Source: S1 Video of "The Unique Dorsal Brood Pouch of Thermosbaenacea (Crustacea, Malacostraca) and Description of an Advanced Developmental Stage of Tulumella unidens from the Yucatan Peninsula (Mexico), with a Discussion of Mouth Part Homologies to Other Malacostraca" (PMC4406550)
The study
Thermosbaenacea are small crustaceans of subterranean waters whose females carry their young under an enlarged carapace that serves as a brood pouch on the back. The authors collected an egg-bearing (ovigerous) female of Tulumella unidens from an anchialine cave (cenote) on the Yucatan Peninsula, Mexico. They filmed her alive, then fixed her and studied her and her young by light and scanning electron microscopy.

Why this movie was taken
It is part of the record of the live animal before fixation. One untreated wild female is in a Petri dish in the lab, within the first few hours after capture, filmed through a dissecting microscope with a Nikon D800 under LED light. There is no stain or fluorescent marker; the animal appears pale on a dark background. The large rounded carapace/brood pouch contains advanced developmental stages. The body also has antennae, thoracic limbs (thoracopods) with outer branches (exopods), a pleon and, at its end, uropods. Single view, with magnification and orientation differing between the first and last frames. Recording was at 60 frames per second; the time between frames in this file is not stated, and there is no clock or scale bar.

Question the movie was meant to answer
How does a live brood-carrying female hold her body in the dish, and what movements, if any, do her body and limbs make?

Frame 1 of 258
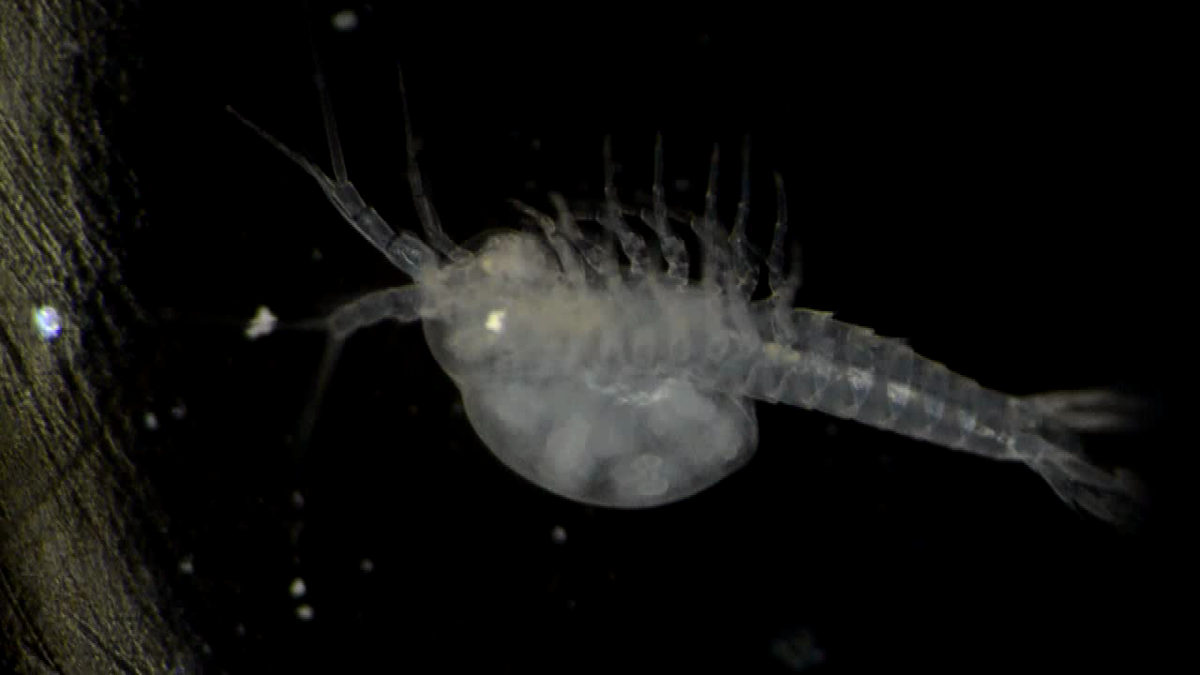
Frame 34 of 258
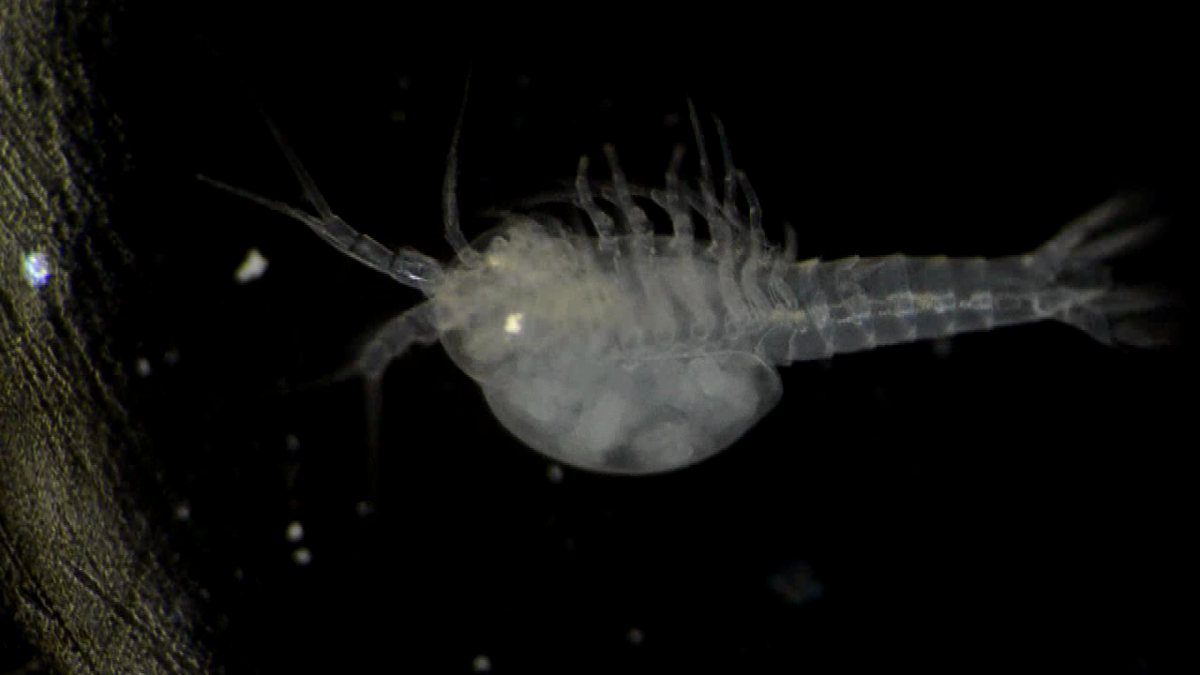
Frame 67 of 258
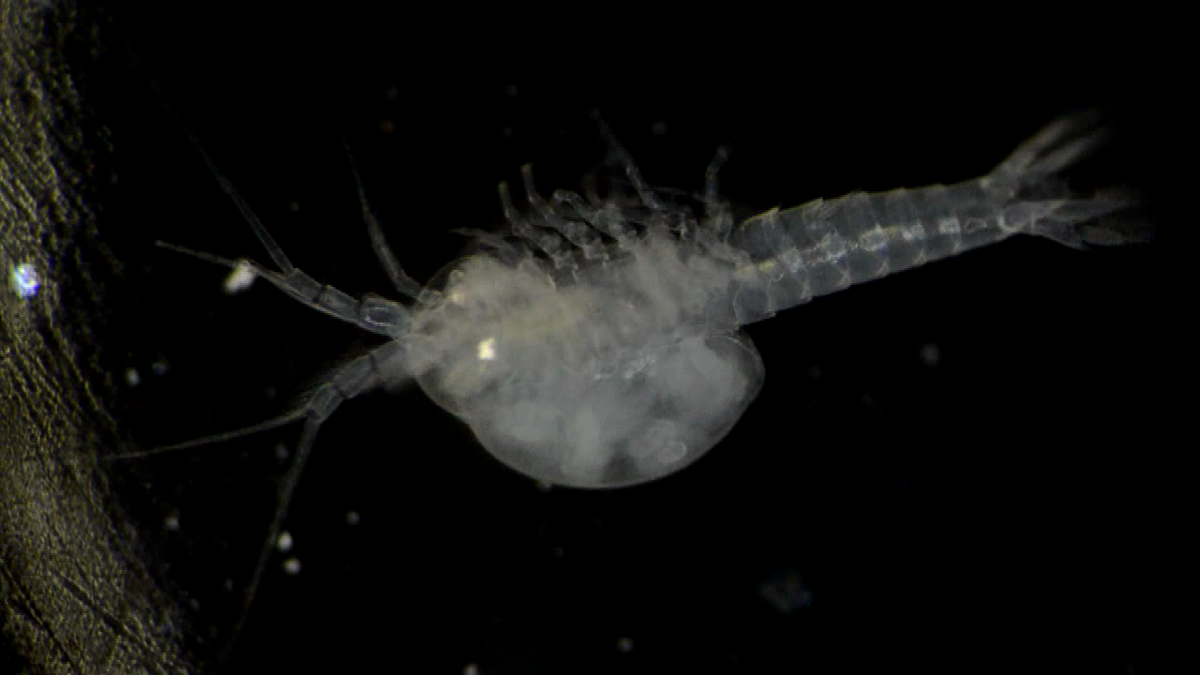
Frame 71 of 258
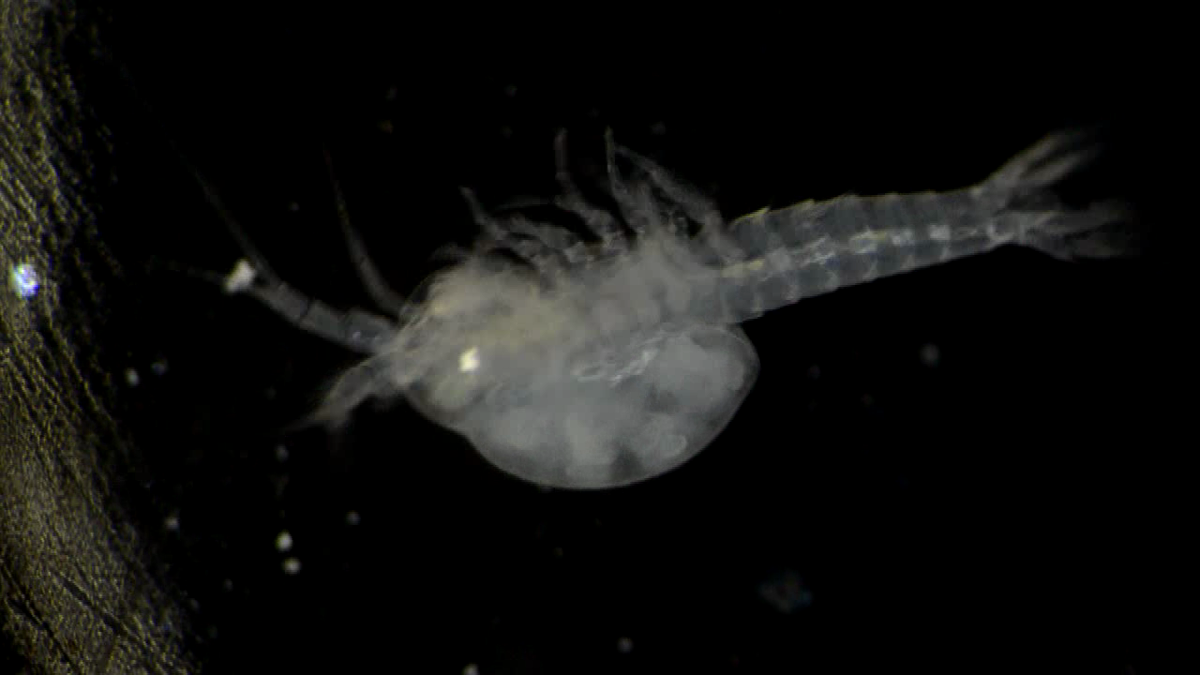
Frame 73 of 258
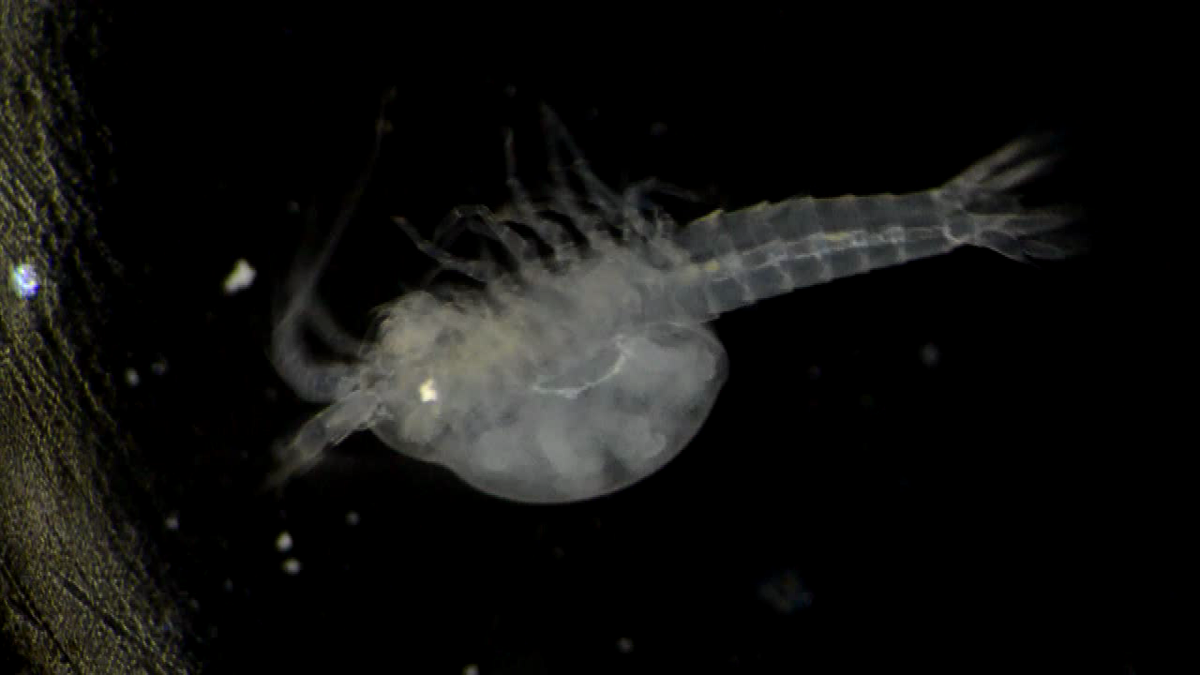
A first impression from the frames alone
Highly reflective, lobed body in the head of an animal from an eyeless group, possibly one of a pair. Seen: one compact body is far brighter than any other tissue in every sheet, keeps its place in the head through about 60-75 degrees of turning, and shows several lobes or granules when in sharp focus (184-199). A fainter spot on the leg side of the head shows at 155-162 and 258, and a similar point seems present earlier (about 1, 37-67). Known: thermosbaenaceans are eyeless cave animals, and the background describes no such structure. Inference: this could be a mineral or purine concretion, a gland deposit, a reflective remnant of a sensory organ, or hard material in the foregut. If the two spots are a pair, an organ is likelier than gut content. If only one is real, swallowed grit or a stomach structure becomes likelier.

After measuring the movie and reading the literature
Paired bright white bodies in cave crustacean's head
One living female of a cave crustacean with reduced eyes has a brilliant white lobed body in her head, and the single front-view photograph shows one on each side; the authors picture but apparently do not mention them, and what they are made of is unknown.

The tests that would say what this body is (polarised light, sections, chemistry, a second animal) cannot be run on these files. What follows is about one female.

The first reader saw a very bright lobed body in the head of a live brooding Tulumella unidens and asked whether it is one of a pair. The bright body is real. A tracker returned it in 258 of 258 frames, with about 25 checked by eye; its median peak is 224/255 against a body 99th percentile of 127. In some frames another point in the mask was nearly as bright, and I did not identify it. The body is cream white, lobed in focus and a disc out of focus. It stays bright as the animal turns, unlike a glint. It recurs in 2 of 2 other movies that show her head. S4 omits the head, and one released young in S5 shows no match.

The second spot is there too, but fainter, yellower and visible only in parts of S1. Its offset turns with the body, as a far-side partner's would, but this was not fitted to a model. The depth test was weak, and S3 shows a pinkish textured patch near the main body that may be something else. The case for a pair rests mainly on one picture, the paper's frontal Fig 1C, where two spots lie in mirror positions. Figs 1A and 1B show a similar body from the left, while the movies appear to show the right. A pair is likely, about 85%.

The premise that the animal is eyeless needs correcting. The authors report ocular scales, each with a pigmented spot. In the fixed female that spot is a small dark red dot at the front margin. The white body lies farther back, judged by eye, and differs in colour, so the two are probably distinct. It is not recognisable in the fixed specimen; dissolution, masking by opaque tissue or viewing angle could each explain that.

Its nature is inferred. Reflecting cells or a stored deposit fit best, at about 55%. Shrimp white cells give a similar effect. A Bellonci-like organ, an eye remnant, gut hard parts or a cyst are not excluded.

The nearest paper is the source itself, which pictures the bodies unlabelled and, in the passages searched, does not mention them. Older monographs could not be read. What is left as new is modest: one female with apparently paired white head bodies, of unknown make and function.

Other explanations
1. Ocular-scale pigment or eye remnant (about 10%). Paper reports a pigmented spot at the base of each ocular scale. Against: that spot is small, dark red and at the front margin; the white body is behind the antennal bases (about one fifth of the way to the pleon in Fig 1A, by eye only) and cream. Views and fixation differ, so the position test is rough.
2. Bellonci-type organ or other concretion-bearing sense organ (about 12%). A Bellonci-like cavity is described in PMC4387709, apparently for Spelaeogriphus, not for the thermosbaenacean Tethysbaena in the passages read. Not excluded.
3. Paired hard foregut parts or swallowed grit (about 8%). Against: lateral mirror positions in Fig 1C and fixed position in 3 of 3 movies. Gut clearance not testable.
4. Parasite, bacterial cyst or attached particle (about 8%). With one animal this cannot be ruled out; mirror placement makes it less likely.
5. Other, including unrecognised tissue (about 6%).
6. Surface glint or lamp artefact (about 1%). Persists through turning, focus and light source.
Separate question: the S1/S3 companion is not the far-side partner but mouthpart or yellow tissue (about 30%). S3 in sharp focus shows a pinkish textured patch beside the main body. Fig 1C supports pairing independently of it.

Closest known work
Nearest opened: PMC4406550 (source). Same animal; pictures the bodies unlabelled and reports a different, dark, more anterior pigment spot. Left as new: only the notice that this one female carries conspicuous white bodies, apparently paired, apart from the reported ocular spot.
PMC4387709 (opened, passages): sectioned brains of Tethysbaena and two other blind peracarids; Bellonci-like cavity in one; no reflecting body in passages read.
PMC10241642 (opened, passages): isoxanthopterin white cells in cleaner shrimp; same optical effect, but skin pattern in a decapod.
PMC3595210 (abstract only): paired calcium bodies in a terrestrial isopod.
PMC7672030 (opened, passages): Theosbaena loko, ocular scales, group called blind and unpigmented; no white body.
PMC12481149 (opened, passages): Tethysbaena scabra called completely eyeless and depigmented; its photograph not viewed.
PMC7031413 (opened, passages): T. unidens cenote records; its photograph (Fig 2A) could not be viewed.
The thermosbaenacean monograph by Wagner (1994) and the 1988 species description were not accessible, so absence from print is weakly established.

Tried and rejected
Tracking the second spot through every frame: unreliable at about 76-135 and 181-206; those values not used. Gaussian widths as a depth test: several fits hit bounds, weak only. S3 tracker: sampled every fourth frame with steps up to 86 px, so used for brightness, and position only where checked by eye (15 frames). Matching body in released young (S5): not found, yolk glints only. Equating the body with the ocular pigment spot: judged unlikely from place and colour. The 'eyeless' premise: corrected by the source text.

